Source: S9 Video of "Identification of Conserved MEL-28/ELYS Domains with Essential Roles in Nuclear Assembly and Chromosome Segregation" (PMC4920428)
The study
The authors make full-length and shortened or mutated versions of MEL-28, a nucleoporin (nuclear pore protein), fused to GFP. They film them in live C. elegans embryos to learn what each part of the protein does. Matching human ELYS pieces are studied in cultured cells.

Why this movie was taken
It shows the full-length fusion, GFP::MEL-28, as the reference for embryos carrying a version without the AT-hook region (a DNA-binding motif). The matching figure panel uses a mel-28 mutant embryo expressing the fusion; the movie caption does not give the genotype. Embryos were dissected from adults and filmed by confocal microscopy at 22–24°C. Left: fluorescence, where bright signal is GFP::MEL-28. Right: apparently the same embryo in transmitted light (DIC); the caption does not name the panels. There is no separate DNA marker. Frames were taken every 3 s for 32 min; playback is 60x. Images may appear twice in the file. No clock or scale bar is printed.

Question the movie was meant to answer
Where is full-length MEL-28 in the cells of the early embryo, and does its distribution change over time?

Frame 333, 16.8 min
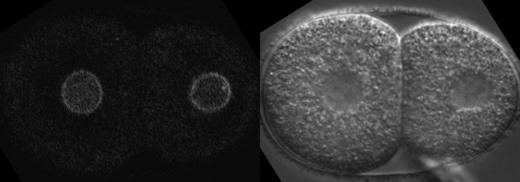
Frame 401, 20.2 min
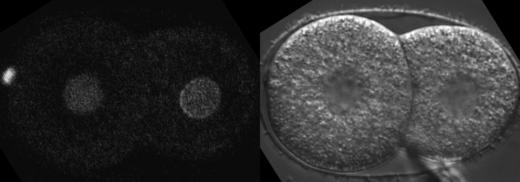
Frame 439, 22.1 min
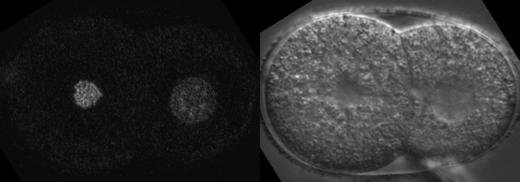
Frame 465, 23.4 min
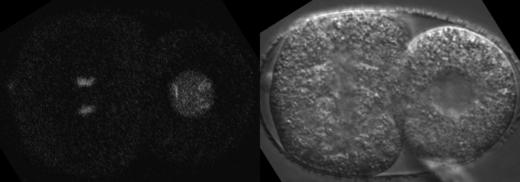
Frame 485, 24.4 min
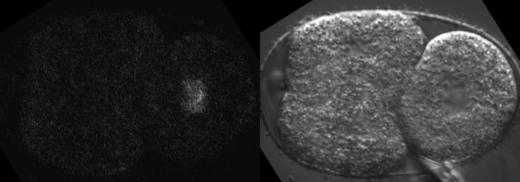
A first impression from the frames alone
The AB–P1 delay is already present when MEL-28 starts to leave the rim, and it stays nearly constant through anaphase. Seen in the frames and notes: AB's rim starts fading near 15.6 min, is gone by about 18.5, its territory contracts from 21.1 and its sets part near 22.7. P1 does the same near 19.0, 21.3, about 24.0 and 26.2 min. The lag is about 3.4 min at fade onset and about 3.4 min at anaphase, and both cells take about 7 min between the two. AB keeps a full rim for only about 4 min, so MEL-28 starts leaving near the middle of the AB cycle while the nucleus is still widening. Established: AB enters mitosis before P1 through differences in PLK-1 and checkpoint activity. Inference: MEL-28 departure may be one of the earliest visible steps of a mitotic-entry programme that then runs at similar speed in both cells.

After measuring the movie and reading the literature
Sister-cell delay mostly precedes pore protein's exit
In all five two-cell worm embryos measured, at least about 70% of the later-dividing sister's delay was already there when the pore protein MEL-28 was half gone from the nuclear rim, including one mutant embryo whose delay was about three times longer.

No movie here carries a DNA, replication or kinase marker, and none combines MEL-28 timing with PLK-1 or checkpoint depletion, so the cause of the delay is untested. What can be tested is when the lag between the two sister cells appears.

In the two-cell worm embryo AB divides before P1. I tracked both nuclei and measured how far the rim exceeds the interior. In the main movie AB loses half its rim excess at 17.3 min and P1 at 19.7; whole-curve matching gives 2.55 min. The territories contract with a lag of 2.6-2.9 min, and anaphase follows at about 22.8 and 26.2 min, a lag of about 3.3. About three quarters of the delay exists at departure. The reader's 3.4 min at onset is too long, and departure is nearer 60% of AB's cycle than its middle, with the nucleus almost full size.

Focus does not explain the main movie: AB keeps its diameter and gains total fluorescence while its rim fades, and P1 keeps its rim in the same images before repeating the sequence. That also argues against bleaching.

Across five embryos, half-loss and anaphase lags were 2.4 and 3.3, 2.4 and 2.8, 2.2 and 2.2, 1.5 and 2.1, and in the AT-hook mutant 7.2 and 7.4 min. So in 5 of 5 at least about 70% of the lag precedes half-departure. In the single mutant, P1 keeps a bright rim throughout AB mitosis and loses it around frames 409-441.

Several measurements oppose a strictly constant lag. P1 takes longer than AB after half-loss in 4 of 5 embryos, by up to 1 min. Contraction lags exceed rim lags in all five. Judged at 75% rather than 50% of the rim, the mutant lag is only 4.8 min and S3's only 1.2. Early P1 dimming in the mutant occurs without interior filling, but bleaching or focus there was not proved. S3 has a focus shift, S4 is a projection, and two AB anaphases are approximate.

The paper reports that MEL-28 leaves before complete envelope breakdown and tabulates P1 delay at cytokinesis, its lengthening in this mutant and partial rescue by removing ATL-1; the parts I read do not time departure in the two cells. The nearest paper shows MEL-28 leaving zygotic pronuclei early in prophase, before PLK-1 gathers there. A review attributes the AB-P1 lag to replication, checkpoint, PLK-1 and cyclin B3 differences.

The result is largely expected: a known early prophase step runs on the known AB-P1 timetable. The small addition is the measured lag in five embryos, and one mutant in which most extra delay precedes half-departure.

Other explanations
1. Focus effect: AB drifts off its equator. Against: in the main movie AB radius stays 22-23 px during loss while interior and total GFP rise, and P1 keeps its rim in the same frames then repeats the sequence; also seen in 7-plane projections. For: a focus dip near main frame 401 falls in late P1 departure, and S3 AB has a real shift at about 12.5 min, at its measured departure. Explains the main result: 0.05; contributes to S3 timing: 0.6.
2. Bleaching. Against: total nuclear GFP rises during loss and the nuclei change at different times under the same exposure. Main movie 0.02; may contribute to early mutant P1 dimming: 0.4.
3. The delay accrues mainly in mitosis. Against: half-loss lag is at least about 70% of anaphase lag in 5 of 5. 0.05 as main cause; a minor post-departure share (up to about 1 min, 4 of 5 embryos): 0.6.
4. Import of fresh MEL-28 dilutes rim contrast rather than departure. Partly true early (interior rises before the rim falls), but absolute rim later falls from about 50 to about 30 units. 0.1 as sole cause.

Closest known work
Nearest: PMC10355831 (opened, passages). In the zygote, GFP::MEL-28 and the Y-complex leave the envelope early in prophase with chromosome condensation, after NPP-7 and before PLK-1 accumulates there (250 s before anaphase); partial plk-1 RNAi did not noticeably alter it. Same: early MEL-28 departure. Differs: P0 pronuclei, not AB-P1 lag. It already gives 'one of the earliest visible steps'.
PMC7859328 (opened, passages; review): P1 divides about 2 min after AB owing to delayed replication and ATL-1/CHK-1 activity in P1 plus more PLK-1 and cyclin B3 in AB. Differs: no MEL-28 timing.
PMC5058509 (opened, passages): replication stress lengthens the interval before nuclear envelope breakdown; cites stronger P1 delay. Differs: no MEL-28.
PMC7255879 (abstract only): more CYB-3 in AB than P1.
Benkemoun 2014 (PMC4033775, could not be opened), Brauchle 2003 and Budirahardja 2008 are known here only through that review.
Left as new: the AB-P1 lag measured at MEL-28 departure in five embryos, and its size in one AT-hook mutant.

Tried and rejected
Rim/interior ratio alone was rejected for the mutant because its nucleoplasm is near background and the ratio diverges; rim minus interior was used. Mutant AB zero-crossing (17.4 min) was set aside because the rim is visually gone by about frames 289-301. S3 top AB radius timing was set aside for a focus shift near frame 253. S10 top AB anaphase is out of focus and was placed from DIC elongation at about frames 313-317. S4 top is weak because projection fills the interior. 'The mutant's extra delay is entirely before departure', written in my first draft, was withdrawn because of the 75% measurement. Bleaching and repeated frames were not found to explain the main movie.

